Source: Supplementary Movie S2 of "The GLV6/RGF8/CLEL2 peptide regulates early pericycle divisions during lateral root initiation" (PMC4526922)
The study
The authors change the level of the small secreted peptide GLV6 in Arabidopsis thaliana seedlings, by altering gene expression or adding synthetic peptide, and examine the early steps of lateral root formation in the pericycle.

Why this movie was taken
It compares peptide treatment with a control. Four-day-old GATA23pro:NLS-GFP-GUS seedlings had the primary root bent by hand to induce a lateral root, and gelled medium with peptide (1 µM) was placed on top immediately. Green is nuclear GFP, which marks lateral root founder cell nuclei. Left: rGLV6p SO3, a control peptide with the same amino acids in random order. Right: GLV6p Hyp SO3, GLV6 peptide with sulfonated tyrosine and hydroxyproline. Confocal imaging, one frame every 5 min; the printed clock (h:min) runs from 00:00 to 07:15, and time zero is about 30 min after bending. White arrowheads, present in the last frame, are not explained. Scale not given.

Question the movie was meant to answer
Does added GLV6 peptide change the behaviour of founder cell nuclei (position, timing, division) compared with the control peptide, and if so, how?

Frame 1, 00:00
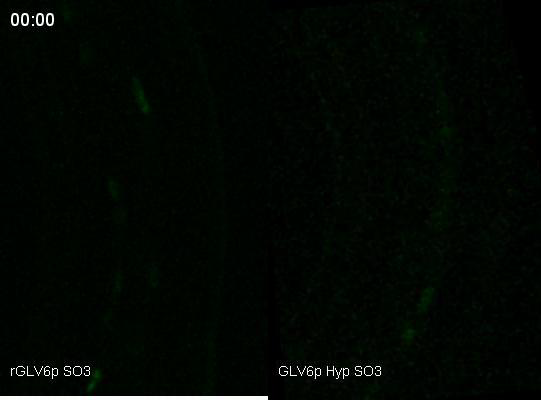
The root is preparing to make a new organ from the pericycle, the cell layer around its vascular core. In Arabidopsis, bending concentrates auxin on the outer side of the curve, and pericycle cells next to a xylem pole there become founder cells. From other work, auxin switches on GATA23 as these cells are specified. The nuclei of neighbouring founder cells then swell and move toward their shared end wall, and the cells divide asymmetrically across the file, leaving short daughters in the centre flanked by longer ones. GLV6 is a secreted peptide whose sulfated tyrosine is important for receptor recognition. Flooding the tissue with it asks whether this choreography depends on how much peptide is present and where, with the scrambled peptide as control.

About 30 min after bending, both roots are still near the start. Reporter signal is very weak, and the few visible nuclei are slim, elongated along the root and spaced out in files, as expected of long pericycle cells that have not begun to swell or divide. GFP needs time to be made and mature, so this signal probably reflects expression from before the bend. Two nuclei already lie close together in the GLV6-treated root, but without cell outlines I cannot tell whether they belong to neighbours or sisters. No peptide effect can be read yet.

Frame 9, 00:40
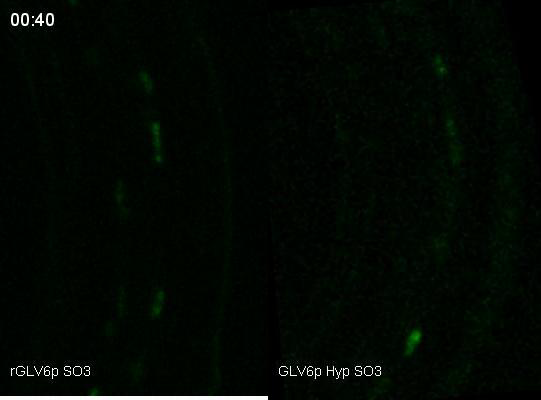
Pericycle nuclei in both roots are travelling along their files, probably being repositioned within long cells before division; in other root cells, myosin pulling on actin drives such movement. In the control, a slim nucleus slides along the upper file, moving fastest between 00:15 and 00:20 and far more than its neighbours, so root growth or drift alone cannot explain it. A second nucleus now appears behind it. They more likely overlapped, or the second came into focus, than arose by mitosis: no loss of nuclear GFP, expected when the envelope breaks down, is visible.

In the GLV6-treated root, the close pair becomes one compact, brighter body by 00:15. Because a thin bridge joined the two parts at 00:05, my earlier "two nuclei" may have been one stretched nucleus gathering itself, though two neighbours now overlapping remains possible.

Slightly clearer nuclei could reflect accumulating GFP or better focus. Most remain slim, and mobility in both roots reveals no GLV6-specific effect yet.

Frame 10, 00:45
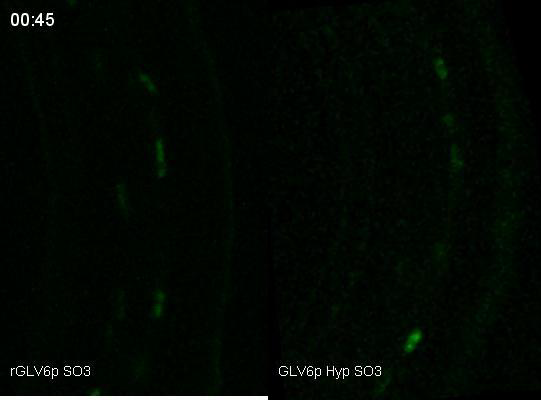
In the control root, one pericycle nucleus is still being carried along its cell. The slim nucleus in the upper file advances by roughly two-fifths of its own length in 5 min, while the nuclei behind it, ahead of it and in the next file stay almost still, so this is not tissue drift. It keeps its length, which suggests the whole nucleus is being transported rather than stretched, probably along the cytoskeleton. The gap behind it widens by about half. It is nearing the nucleus ahead but remains almost three nuclear lengths away, so this is not yet a pair meeting at a shared wall.

In the GLV6-treated root, the nuclei at either end of the visible file hold position. The faint elongated signal between them now reads as two parts, with the lower shifted slightly away. These could be two nuclei separating, or uneven signal from one; at this brightness I would not call it division. Swelling is not evident, and no GLV6-specific effect has emerged.

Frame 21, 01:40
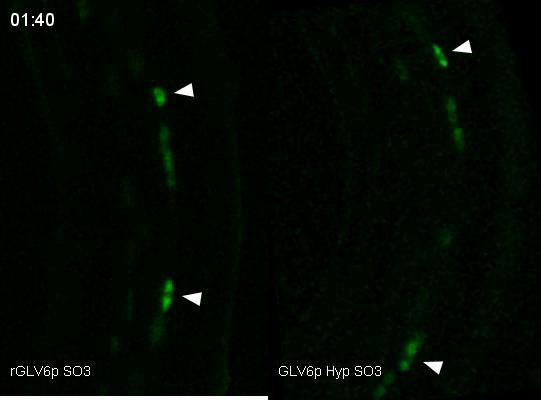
Pericycle nuclei are now lining up with partners within their files, and GATA23 reporter signal is rising in both roots, so more GFP has accumulated. In the control, the slim nucleus slows after about 00:55, and a fainter nucleus ends up directly behind it. Further along, another faint nucleus closes on the arrowheaded one after 01:05. The other arrowheaded nucleus becomes shorter and rounder, possibly the start of swelling.

In the GLV6-treated root, the two-part signal resolves into two nuclei separated by a fully dark gap from 00:50 to 01:30, which settles my earlier doubt. The middle one first sits nearer the nucleus above, then by 01:40 lies almost end to end with the one below, so transport seems reversible. The lowest body lengthens and looks two-lobed; stretching, overlap or an unlabelled nucleolus could explain this, and division is not shown.

Arrowheads, present from 01:00, probably mark nuclei chosen for tracking. Since 00:45 the control pair has converged by roughly a tenth, while the GLV6 pair has moved slightly apart. With one root each, and possible tissue deformation, this is only a hint of a peptide effect.

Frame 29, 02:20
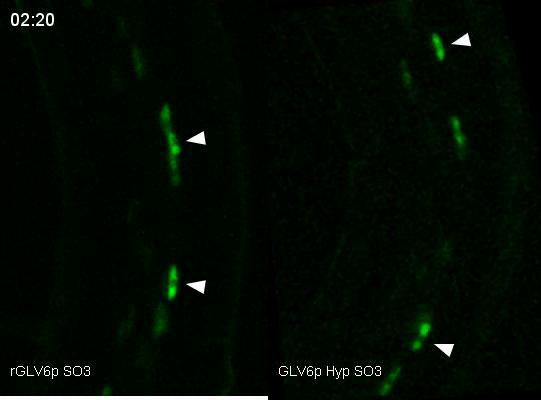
In the control root, the upper marked nucleus is now migrating toward its partner, as expected of founder cells preparing to divide asymmetrically. Its advance is steady over the 40 min while the far end of the slim nucleus ahead barely moves, so drift cannot explain it. With a smaller shift of the lower nucleus, the marked pair has closed its gap by nearly a third.

At 01:55 the travelling nucleus overlaps another, and by 02:00 one lies behind it. The nuclei probably passed each other in overlapping cells at different depths. Division cannot be excluded, but no mitosis is visible, and the overlap makes identity depend on the arrowhead. The persistent dark band in the lower marked nucleus fits a nucleolus better than division.

With GLV6, the marked pair approaches by only a few percent, although nearby nuclei still shift and overlap. Transport is therefore not blocked; GLV6 may disturb its coordination, but these two roots may also differ in developmental stage. The two middle nuclei keep sliding together until they coincide as one compact body at 02:05, then show as two parts again. Because a dark gap separated them earlier, two nuclei overlapping at different depths explains this better than one nucleus changing shape.

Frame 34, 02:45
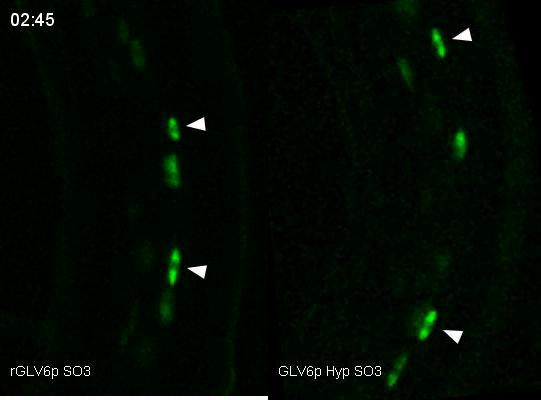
In the control root, the crowded pericycle nuclei separate into two bodies, and the approach of the marked pair stalls. By 02:35 the upper marked nucleus is short and compact, with a fainter, larger nucleus ahead of it. That fainter nucleus then moves toward the lower marked one, closing their distance by roughly a fifth by 02:45. The marked nuclei draw apart by about a tenth, then return to nearly their 02:20 spacing, so migration is not the steady advance I described. Overlapping nuclei slipping past each other explains this better than division: both keep nuclear GFP, and they differ in size and brightness. The fainter nucleus looks broader, perhaps from swelling, perhaps from defocus.

With GLV6, the two middle nuclei coincide as one compact body from 02:25 onward, so they have probably come to lie side by side in neighbouring or overlapping cells, although one could also have left the focal plane. The marked pair is only 2–3% closer, and the lower nucleus and its neighbour shift together, suggesting tissue movement. Since net convergence is now small in both roots, this interval does not strengthen the hint of a peptide effect.

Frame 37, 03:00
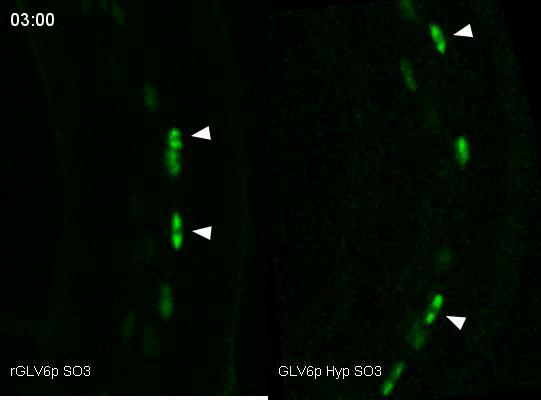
In the control root, the founder cell nuclei resume converging, and this time the lower marked nucleus does most of the travelling. It covers about one nuclear length in 15 min at a fairly even pace, while the nucleus behind it ends almost where it began, so active transport explains this better than tissue drift. The marked pair closes its gap by about a third. The fainter nucleus between them reverses and meets the upper marked one by 02:55; its earlier approach to the lower one was temporary. Their contact could be overlap at different depths or pairing at a shared wall, and no division is visible. Another faint nucleus follows from further up the root.

With GLV6, the lower marked nucleus advances about half its length, uncovering a fainter nucleus behind it, while the lowest nucleus moves slightly the other way. Nuclei here are thus also transported individually, yet the marked pair closes by only about 4%. The contrast again hints at weaker convergence with GLV6, though control migration is itself intermittent.

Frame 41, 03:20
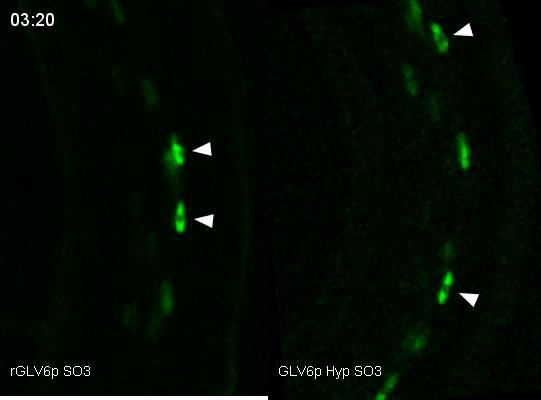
The control founder cell nuclei are converging from both sides: since 03:00 the marked pair has closed its gap by nearly another third, about one nuclear length. The nuclei farther out hardly move, so the tissue is not simply being compressed. The lower nucleus creeps forward fairly evenly, whereas the upper one makes most of its advance after 03:15. It then lies alongside the fainter nucleus, so their contact at 02:55 was probably overlap between adjacent cells, not pairing at a shared wall. Both marked nuclei keep their GFP, so there is no sign of mitosis.

With GLV6, the lower marked nucleus travels steadily toward its partner by about three-quarters of its length while those behind it shift the other way, which indicates active transport. The pair closes by only 7–8%, but because it began much farther apart, my percentages exaggerated the contrast; measured in nuclear lengths, the two roots now differ less. The middle body looks briefly two-part, then slim and single again, which the two overlapping nuclei would show if they slid partly apart and back; both parts keep their GFP, so this is not division.

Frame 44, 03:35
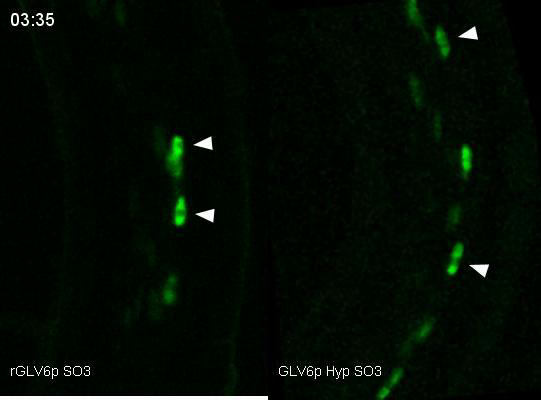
The founder cell nuclei nearest the middle of the GLV6-treated root are now converging, while the marked pair in the control pauses. With GLV6, the lower marked nucleus climbs steadily by almost one nuclear length, and a fainter nucleus ahead of it goes slightly farther. The middle nucleus and its fainter neighbours edge the opposite way. The outermost nuclei move least, whereas simple compression should displace them most, so transport within individual cells fits better. The marked pair closes by about 13%, so the peptide clearly leaves nuclear transport working, and the hint of weaker convergence loses support.

In the control, the marked nuclei shift slightly and keep nearly the same spacing. Meanwhile, a faint nucleus from farther up covers about one and a half nuclear lengths and draws alongside the upper marked one, probably in an overlapping cell at another depth. The lower GLV6 nucleus keeps its dark waist as it travels, favouring a nucleolus over mitosis; no division is visible in either root.

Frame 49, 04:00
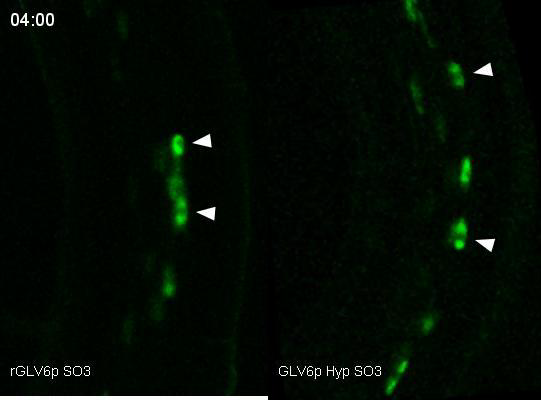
Founder cell nuclei in the GLV6-treated root now converge strongly from both sides, while the marked control pair stays about as far apart as before. With GLV6, the upper marked nucleus travels about one nuclear length, fastest after 03:55, and becomes shorter and broader, perhaps the beginning of swelling. The lower one covers about three-quarters of a length, mostly between 03:45 and 03:50, then stalls as it merges in view with the fainter nucleus ahead. The pair closes by just over a quarter, and nuclei farther out move much less, so active transport explains this better than compression. My earlier hint of weaker convergence with GLV6 now looks more like a difference in timing, possibly a delay, though a single root per treatment cannot show that.

In the control, the fainter nucleus leaves the upper marked one, which stays compact, and reaches the lower one by 04:00. This repeats its earlier back-and-forth and could be overlap or pairing at a shared wall. Neither root shows a clear mitosis.

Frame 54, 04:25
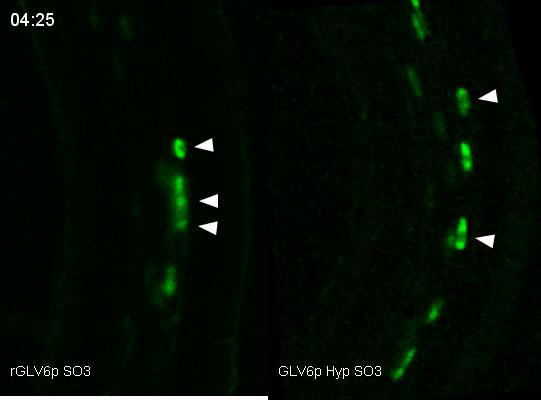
In the control root, the lower marked founder cell has probably just divided, the first convincing candidate mitosis in this movie. By 04:05 its compact nucleus gives way to a dim, elongated haze, as expected when the envelope breaks down and nuclear GFP spreads through the cell. By 04:25 a small separate body condenses at the lower end, and two arrowheads bracket the original nuclear position, probably marking the daughters. The nucleus alongside obscures the upper one, so defocus plus overlap remains possible. The upper marked nucleus stays intact, so the partners are not dividing in synchrony.

With GLV6, the upper marked nucleus advances about one length, fastest before 04:05, while the middle one approaches it by half a length. The lower marked nucleus stays put. The upper nucleus slims, then shortens again, so its compact form at 04:00 was probably deformation, not swelling. Nuclear transport continues without visible mitosis, consistent with later division, but one root per treatment cannot establish a peptide delay.

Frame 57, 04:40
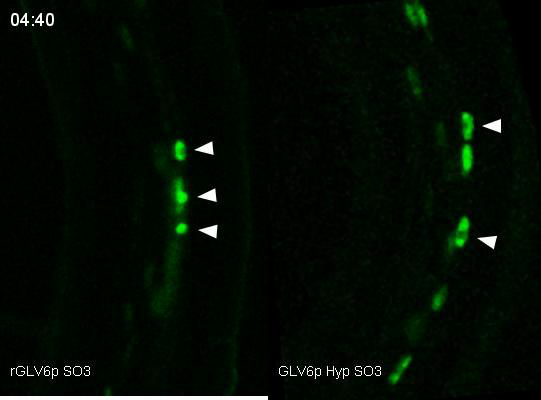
In the control root, the lower marked founder cell has very likely completed mitosis. The cytoplasmic haze clears as NLS-GFP concentrates in two compact bodies, as expected when daughter nuclei re-form and resume import. They brighten by 04:35 and have drawn about a third farther apart by 04:40. This strengthens my division call, although the overlapping nucleus still blurs the upper daughter. Between 04:35 and 04:40 the next cell down abruptly loses its compact nucleus and fills with a long, faint streak, probably its own envelope breakdown releasing GFP. Mitosis thus seems to be spreading to neighbouring pericycle cells, while the upper marked nucleus stays intact.

With GLV6, the upper marked nucleus advances nearly one length, fastest from 04:30 to 04:35, until it sits end to end with the almost stationary middle nucleus. They probably face each other across a shared wall, though without outlines overlapping files remain possible. Neither these nor the lower marked nucleus shows mitosis, which fits later division in this root.

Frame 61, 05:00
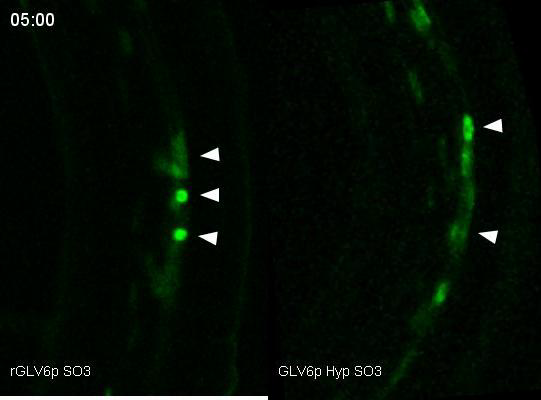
Mitosis has very likely begun in the GLV6-treated root and is spreading in the control. With GLV6, the lower marked nucleus abruptly gives way by 04:45 to a long haze, as expected when envelope breakdown releases NLS-GFP into the cell. The lowest nucleus follows by 04:50. The middle body loses about two-fifths of its brightness by 05:00 but stays compact, so one of two overlapping nuclei may have broken down there, while the upper marked nucleus stays intact.

In the control, the slender nucleus that overlapped the upper daughter vanishes by 04:45 as diffuse haze fills the space around both daughters, so that overlapping cell is probably in mitosis too. The upper marked nucleus disperses by 04:50, and its haze stops sharply above the daughters, probably at the end wall. The daughters, now unobscured, are round, bright and slightly farther apart, which makes that division secure.

The GLV6 haze reaches up to just below the middle body, so the marked nucleus probably broke down well short of that wall, which could make its division less asymmetric. It also leaves little room for a middle cell, so my shared-wall pairing may instead be overlapping files. Mitosis starts about 40 min after the control's first, but a peptide delay remains unproven.

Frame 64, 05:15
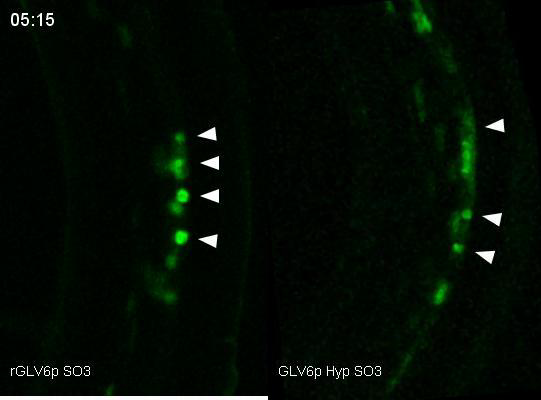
Mitosis is finishing in one marked founder cell of the GLV6-treated root and starting in its partner. The lower marked cell's haze condenses by 05:10 into two small bodies that brighten by 05:15, as expected when daughter nuclei re-form and re-import NLS-GFP. The upper marked nucleus, compact at 05:10, disperses within 5 min, so its envelope has probably just broken down.

In the control, the upper marked cell resolves into two nuclei by 05:15, and the cell below the first pair gains two. A small body also condenses beside the first pair's upper daughter by 05:05, about 20 min after the overlapping nucleus there vanished, so it is probably a daughter of that overlapping cell.

Breakdown to re-formed nuclei takes about 25 min in both roots, so the peptide does not obviously slow mitosis itself; the GLV6 partners enter it about 25 and 40 min later. Some haze persists above the new GLV6 daughters, so I was probably wrong to assign all of it to their mother cell, which weakens my inference about where that nucleus divided. Less asymmetric division therefore remains untested.

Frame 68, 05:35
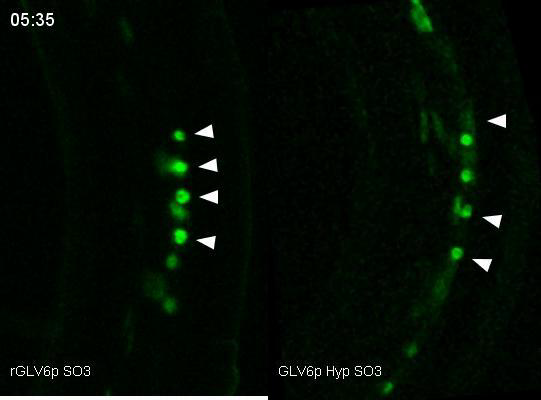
Division is now spreading along the pericycle of the GLV6-treated root. Between the marked cells, two compact nuclei stand out by 05:20, then brighten and move slightly apart, as expected of re-formed daughters. The upper marked cell beside the higher arrowhead still shows only haze, and it broke down too recently to have produced them. They are probably daughters of the middle nucleus, so its gradual dimming, which I left open, was mitosis in another cell that overlaps or adjoins it.

The lower marked daughters separate by about a quarter. The next nucleus below disperses by 05:20, while the lowest cell's streak resolves into two bodies, some 30 min after breakdown.

In the control, the daughters of the upper marked cell and of the cell below the first pair brighten and draw apart by about a quarter, while the first pair barely moves. Divisions span a longer stretch with GLV6, perhaps because more or longer cells are dividing, but scale and developmental stage could differ.

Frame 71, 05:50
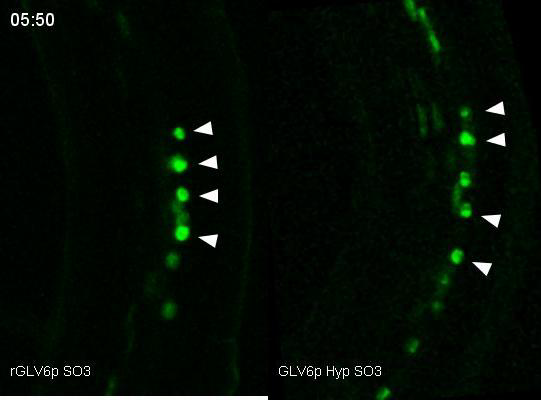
Mitosis is now finishing in the GLV6-treated root's upper marked founder cell. Its haze gives way by 05:45 to a small body at the upper arrowhead, about 30 min after envelope breakdown. The bright nucleus just below enlarges and looks two-lobed by 05:50, so the second daughter has probably re-formed over the middle cell's upper daughter. This suggests the two cells overlap in depth rather than adjoin. The cell below the lower marked pair also resolves into two bodies by 05:50, and the lowest pair draws apart by about a quarter.

In the control, the pair below the marked nuclei separates by about a seventh. The fainter body between the lower marked daughters becomes two by 05:50, which supports a division in the overlapping cell there. A blurred nucleus beside the upper marked pair vanishes by 05:50; envelope breakdown at another depth could explain this, as could loss of focus.

The inner marked daughters sit about one daughter-pair spacing apart in the control but nearly two with GLV6. This fits GLV6 nuclei dividing farther from a shared wall, giving less asymmetric divisions. Without visible walls, I cannot confirm that the marked GLV6 cells are neighbours.

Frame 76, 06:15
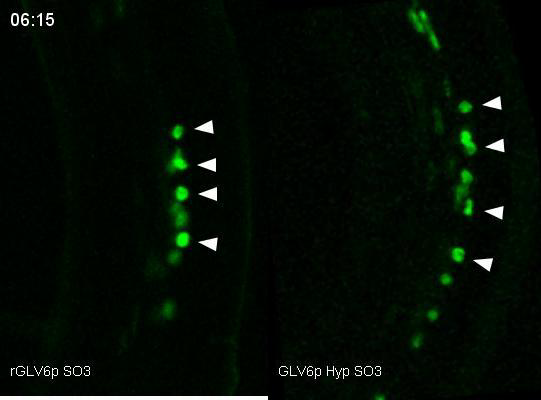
The newly divided pericycle cells in both roots are moving their daughter nuclei apart, probably away from new cell plates, and no fresh envelope breakdown is evident. With GLV6, the upper marked cell's second daughter separates from the overlapping middle-cell nucleus by 06:00, which secures both divisions and supports overlap in depth. Its sisters are now about half again as far apart, while the older lower marked pair barely moves. The pair below that spreads by about 40% and the lowest by about a quarter. In the control, the lower marked pair spreads by about a fifth.

Facing daughters of neighbouring cells lower in each file draw about a third closer, so sister separation itself brings nuclei toward presumed shared walls. The inner marked GLV6 daughters now sit about 1.4 pair spacings apart, against 0.8 in the control; my "nearly two" came from sisters still separating. The hint of less asymmetric division is therefore weaker but remains.

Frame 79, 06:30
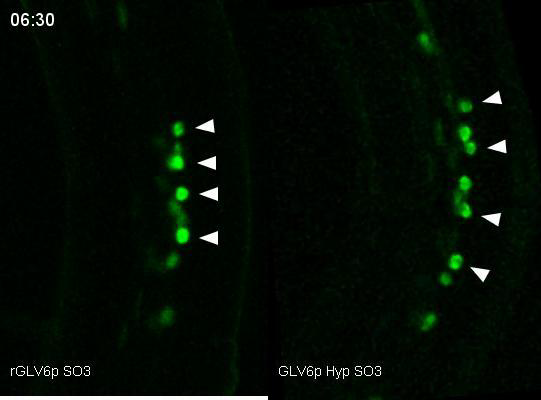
Mitosis is probably reaching another cell of the GLV6-treated root, beyond the upper marked founder cell. The slim, crowded nuclei there lose definition from 06:20, and by 06:30 only one compact nucleus stands in a faint streak along the file. Envelope breakdown in one neighbour would release NLS-GFP like this, though overlap or defocus could contribute.

In the control, two faint bodies appear beside the marked file by 06:20–06:25, on either side of where the blurred nucleus vanished about 30 min earlier. They are probably its daughters, so the control too is still adding divisions, at another depth.

Daughter nuclei elsewhere keep their GFP and keep moving. With GLV6, the middle cell's pair spreads by about a fifth, while the upper marked pair holds still, supporting separate, overlapping cells. Facing daughters at the lower end of the file come together, and the lowest two merge in view by 06:30. In the control, the lower marked daughter and the next cell's facing daughter instead separate by about 40%, so approach to a presumed shared wall is not one-way, as I implied.

The inner marked daughters remain about 1.4 pair spacings apart with GLV6 and 0.9 in the control. That hint of less asymmetric division persists, unproven without walls.

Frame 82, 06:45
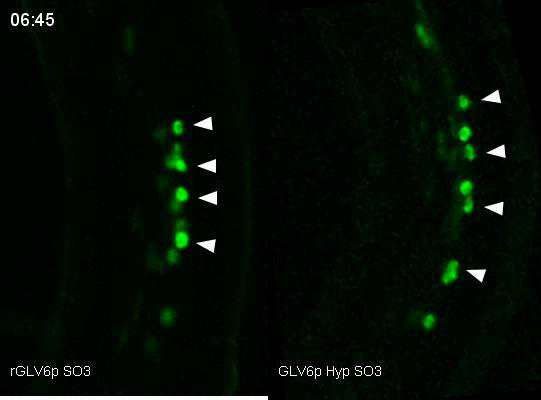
In both roots, daughter nuclei are moving away from their sisters and toward the facing daughters of the next cell, probably gathering at presumed shared walls. With GLV6, the upper and lower marked pairs each widen by about a fifth, and the inner daughters draw about 15% closer. Lower down, the marked daughter moves to meet the next cell's until they merge in view. In the control, the corresponding lower gap closes by about 30%, undoing its recent widening, and the two faint bodies beside the marked file also draw apart by about a fifth, as sisters would.

The inner marked daughters now sit about 0.9 pair spacings apart with GLV6, against 0.8 in the control. Much of the earlier difference was therefore nuclei still travelling, so that hint of less asymmetric division weakens further.

A faint nucleus beside the lower marked pair's upper daughter persists with GLV6 until 06:40, then gives way to a streak along the file by 06:45. An overlapping cell is probably entering mitosis, though defocus is possible. No daughters have appeared beyond the upper marked cell, so the mitosis I suspected there remains unconfirmed.

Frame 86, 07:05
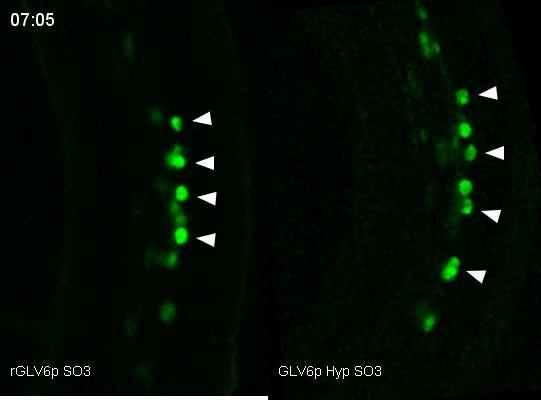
The GLV6-treated root is probably completing a division beyond its upper marked founder cell. The single slim nucleus and faint streak there give way by 07:05 to a new compact body farther along and two small bodies nearby, about 35–45 min after I suspected envelope breakdown. Re-formed daughters beside a neighbouring nucleus would look like this, though refocusing is possible.

Most earlier daughters now move little. With GLV6, the upper marked pair widens by about a tenth, and the two nuclei in contact at the lower arrowhead stay together, probably against a shared wall. The inner upper daughter slims, then rounds again while keeping its GFP, so it is deforming or rotating rather than dividing. The streak lower down has produced no daughters, but only 20 min have passed.

In the control, the two faint bodies beside the marked file move about two-fifths farther apart, which strengthens the reading that they are sisters. The lower facing gap reopens by roughly a third, so gathering there is still reversible. The inner marked daughters sit about 1.0 pair spacings apart with GLV6 and 0.9 in the control, a difference too small to indicate altered division asymmetry.

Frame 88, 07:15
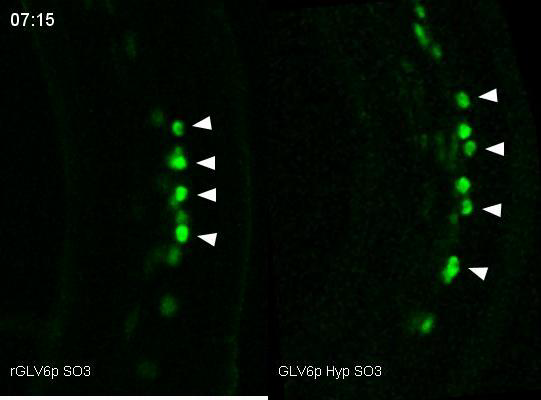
In the GLV6-treated root, division is probably still recruiting pericycle cells. Below the lower marked pair's upper daughter, a small compact body appears by 07:15 in the faint streak, 30 min after I suspected envelope breakdown. It is probably a daughter nucleus re-importing NLS-GFP. Its sister may be hidden in the lowest marked cluster, which now looks three-lobed. Beyond the upper marked cell, two bodies move clearly apart, as sister nuclei would, strengthening that division.

With GLV6, the upper marked sisters draw back together by about 15%, mostly because the inner daughter retreats from its lower counterpart. Control nuclei shift only slightly. The inner gap is now about 1.1 pair spacings with GLV6 and 0.9 in the control, so I read too much into the earlier near-match: nuclei are still moving, and this ratio cannot settle asymmetry. The movie shows GLV6 permits migration and mitosis, with later divisions over a longer stretch, but one root per treatment cannot prove a peptide effect.

